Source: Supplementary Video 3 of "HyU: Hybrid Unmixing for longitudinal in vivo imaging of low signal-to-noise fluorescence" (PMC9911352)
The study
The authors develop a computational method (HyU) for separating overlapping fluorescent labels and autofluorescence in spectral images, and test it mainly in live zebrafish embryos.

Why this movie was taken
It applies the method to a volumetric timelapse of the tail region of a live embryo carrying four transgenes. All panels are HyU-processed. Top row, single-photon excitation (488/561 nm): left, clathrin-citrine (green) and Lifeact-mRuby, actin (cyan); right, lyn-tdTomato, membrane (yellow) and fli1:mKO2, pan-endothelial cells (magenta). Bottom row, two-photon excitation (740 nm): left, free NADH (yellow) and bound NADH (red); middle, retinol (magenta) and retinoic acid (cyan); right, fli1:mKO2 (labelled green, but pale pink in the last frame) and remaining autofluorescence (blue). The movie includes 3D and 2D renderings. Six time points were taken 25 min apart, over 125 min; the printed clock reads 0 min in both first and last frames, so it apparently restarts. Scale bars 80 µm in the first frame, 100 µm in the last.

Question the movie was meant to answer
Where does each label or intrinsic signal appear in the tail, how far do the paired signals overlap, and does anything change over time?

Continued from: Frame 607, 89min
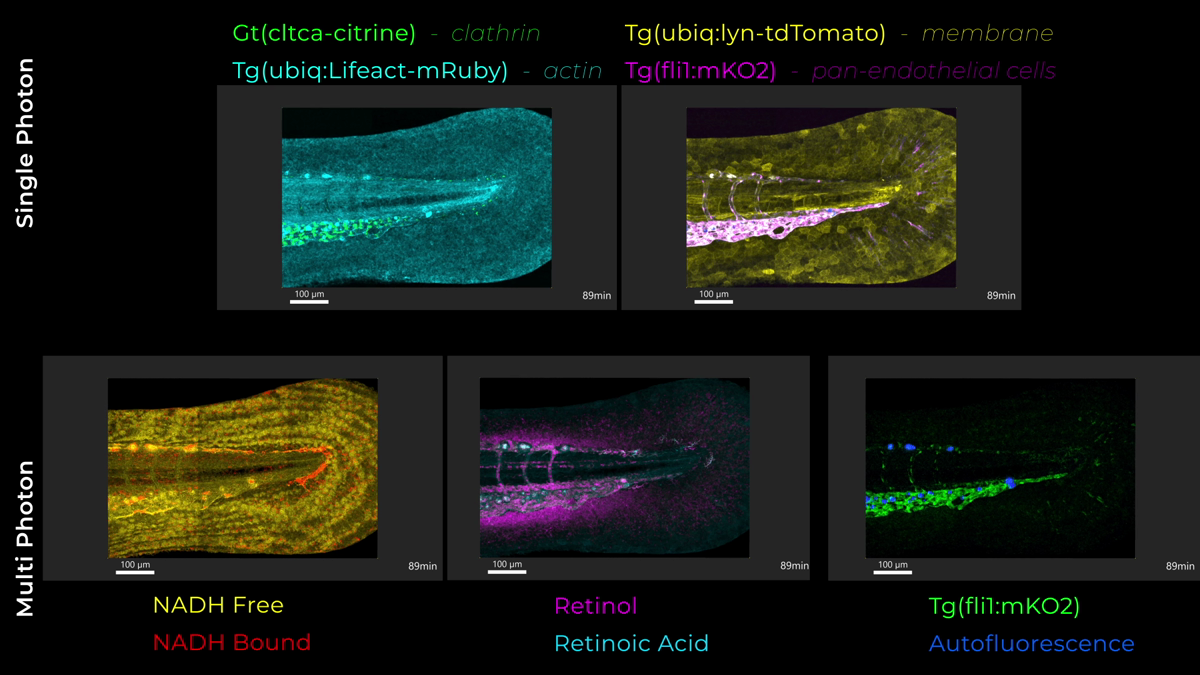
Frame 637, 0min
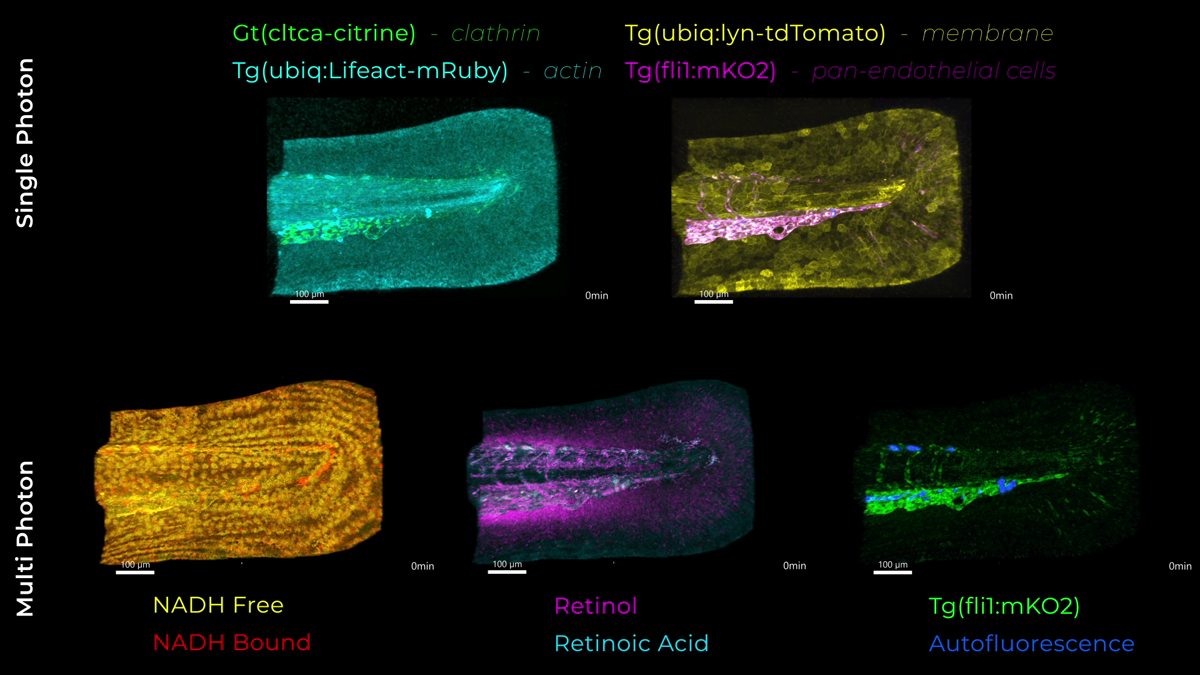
The tail reaches 99 min without visible remodelling, and the clock then restarts at 0 min as the rendering returns to a tilted view of the full depth; the abrupt differences reflect which layers are shown, not biology. Near 91 min one band of fin skin and part of the axial tissue drop out of all displays, so the dark axial strip stands out more, as if the rendered slab lost one optical layer. Just before the restart the same band returns in the NADH and retinoid displays alone, whose clocks jump back to 86 min. A single layer can thus add or remove a whole NADH row, which fits optical planes cutting sloping epidermis.

Epidermal cells then veil the trunk as rows of NADH spots, hiding the dark axial strip and muting the dorsal bound-NADH line and hook, so both lie beneath the skin. Retinol and retinoic acid mesh likewise covers the rungs, consistent with a shallower layer. Under two-photon excitation, many radial fli1-positive streaks, probably mesenchymal cells, appear in the distal fin fold; they belong to this first time point, so their appearance is not migration.

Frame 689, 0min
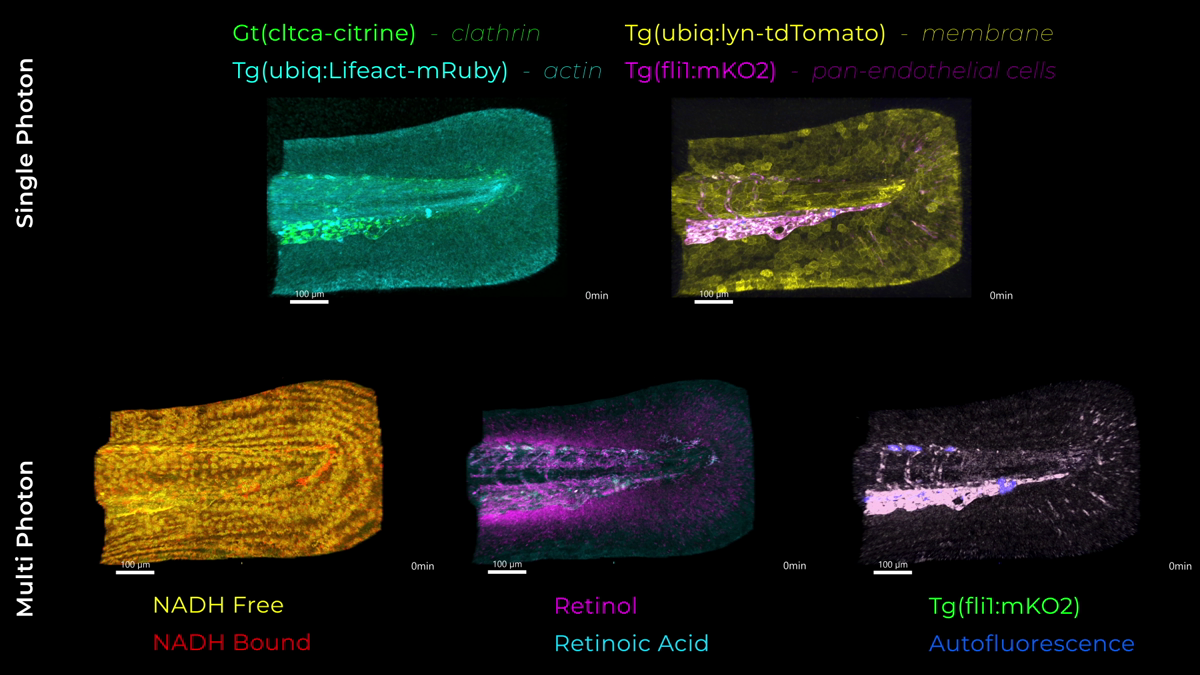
The tail does not change here: the clock stays at 0 min, and every vessel, skin cell and pigment-like body keeps its place. The two-photon display of fli1:mKO2 is gradually recoloured and brightened, so the endothelium has not raised its expression. The clathrin and Lifeact display dims smoothly by roughly 15% over the same held volume, which likewise is not a loss of actin. NADH stays constant.

The brighter display makes weakly labelled structures easier to follow. The intersegmental vessels read as near-complete rungs between the plexus and dorsal trunk, and radial streaks, probably fin mesenchymal cells, fan out around the axial tip. A faint haze over the whole fin rises too, which is more likely background or imperfect unmixing than widespread fli1 expression.

Autofluorescence stays in discrete dorsal clusters and the large distal body, but the thin autofluorescent strip along the plexus's dorsal edge is harder to separate from endothelium. Streak visibility depends partly on display brightness, so streak numbers cannot be compared across views as evidence for or against migration.

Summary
The zebrafish tail keeps its vascular plan across the sampled period: a looped ventral venous plexus gives way to thin intersegmental vessels, with epidermis and fin mesenchyme around the muscular axis. Clathrin-citrine concentrates in the plexus, fitting the scavenging endocytosis known in caudal vein endothelium [PMC9665412]. No vessel visibly sprouts or regresses.

The first pass shows five volumes, held at 0–34, 36–71, 73–107, 108–144 and 146–179 min on the printed clock; the sixth stated time point does not appear. Probably taken 25 min apart, they change only at four steps, and the drift within each is a turning view. At every step the NADH signal moves from free toward bound, while lyn-tdTomato dims by about 10%. Autofluorescent bodies also change: a spot lies beside one intersegmental vessel at 36–71 min, none is seen at 73–107, one lies beside the neighbouring vessel at 108–144, and an elongated body lies at the plexus's dorsal edge at 146–179. The distal patch goes from large to elongated, angular and oval. Depth shifts contribute.

After the restart, layer-by-layer and flat views show that epidermal NADH veils a darker axis. The flat view, to about 100 min, replays the first three volumes, and the final 0 min views change only rendering.

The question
The movie answers location well, overlap partly and change cautiously. Clathrin-citrine fills the plexus, whereas Lifeact is widespread; lyn-tdTomato outlines skin cells, and fli1:mKO2 marks vessels plus probable fin mesenchyme (0, 73 min). Free NADH dominates epidermis in contour-like rows made by optical planes cutting sloping skin; bound NADH lines the axial borders and hooks around the tip (47 min, flat view). Retinol flanks the trunk and traces intersegmental vessels (47, 73, 146 min); retinoic acid overlaps it in patches, some probably pigment leakage. Autofluorescence is mainly discrete bodies, largely separate from endothelium in outline. Projection and leakage limit overlap claims. Layout persists. Between the first and fifth volumes displayed free NADH falls about 11% and bound NADH rises by more than a quarter, in trunk and fin together; brightness is as rendered, so this is a direction, not a concentration.

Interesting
The shift from free to bound NADH repeats at all four steps and stays level within each held volume. I am fairly confident of the displayed trend, not its cause. In cultured cells oxidative metabolism and peroxide stress both lower the free-to-bound ratio [PMC3489895]; light exposure, depth or unmixing altered as tdTomato bleaches are alternatives. DsRed-type proteins bleach quickly near 750 nm in other work [PMC8775990]. Fewer scans, unlabelled siblings and lifetime imaging would separate them.

Bound NADH forms a persistent hook at the axial tip, forked ventrally from the first volume. Cells there may hold a distinct metabolic state. The position is secure, the identity is not. Lifetime imaging and respiratory inhibitors could test it.

Retinol forms rungs aligned with intersegmental vessels and a band where the caudal artery should run (47, 73, 146 min). Endothelium, perivascular cells, plasma or tissue at the somite borders could carry it. The alignment is fairly secure; the source is not. Single-plane imaging with a plasma dye and retinol depletion would help.

The clathrin-citrine mesh fades to almost nothing before the fli1:mKO2-positive plexus ends (47, 73 min). Scavenging endothelium may be concentrated proximally, or distal vessels may be thinner or younger. I have low to moderate confidence. Injected scavenger-receptor ligands and a venous marker would test this.

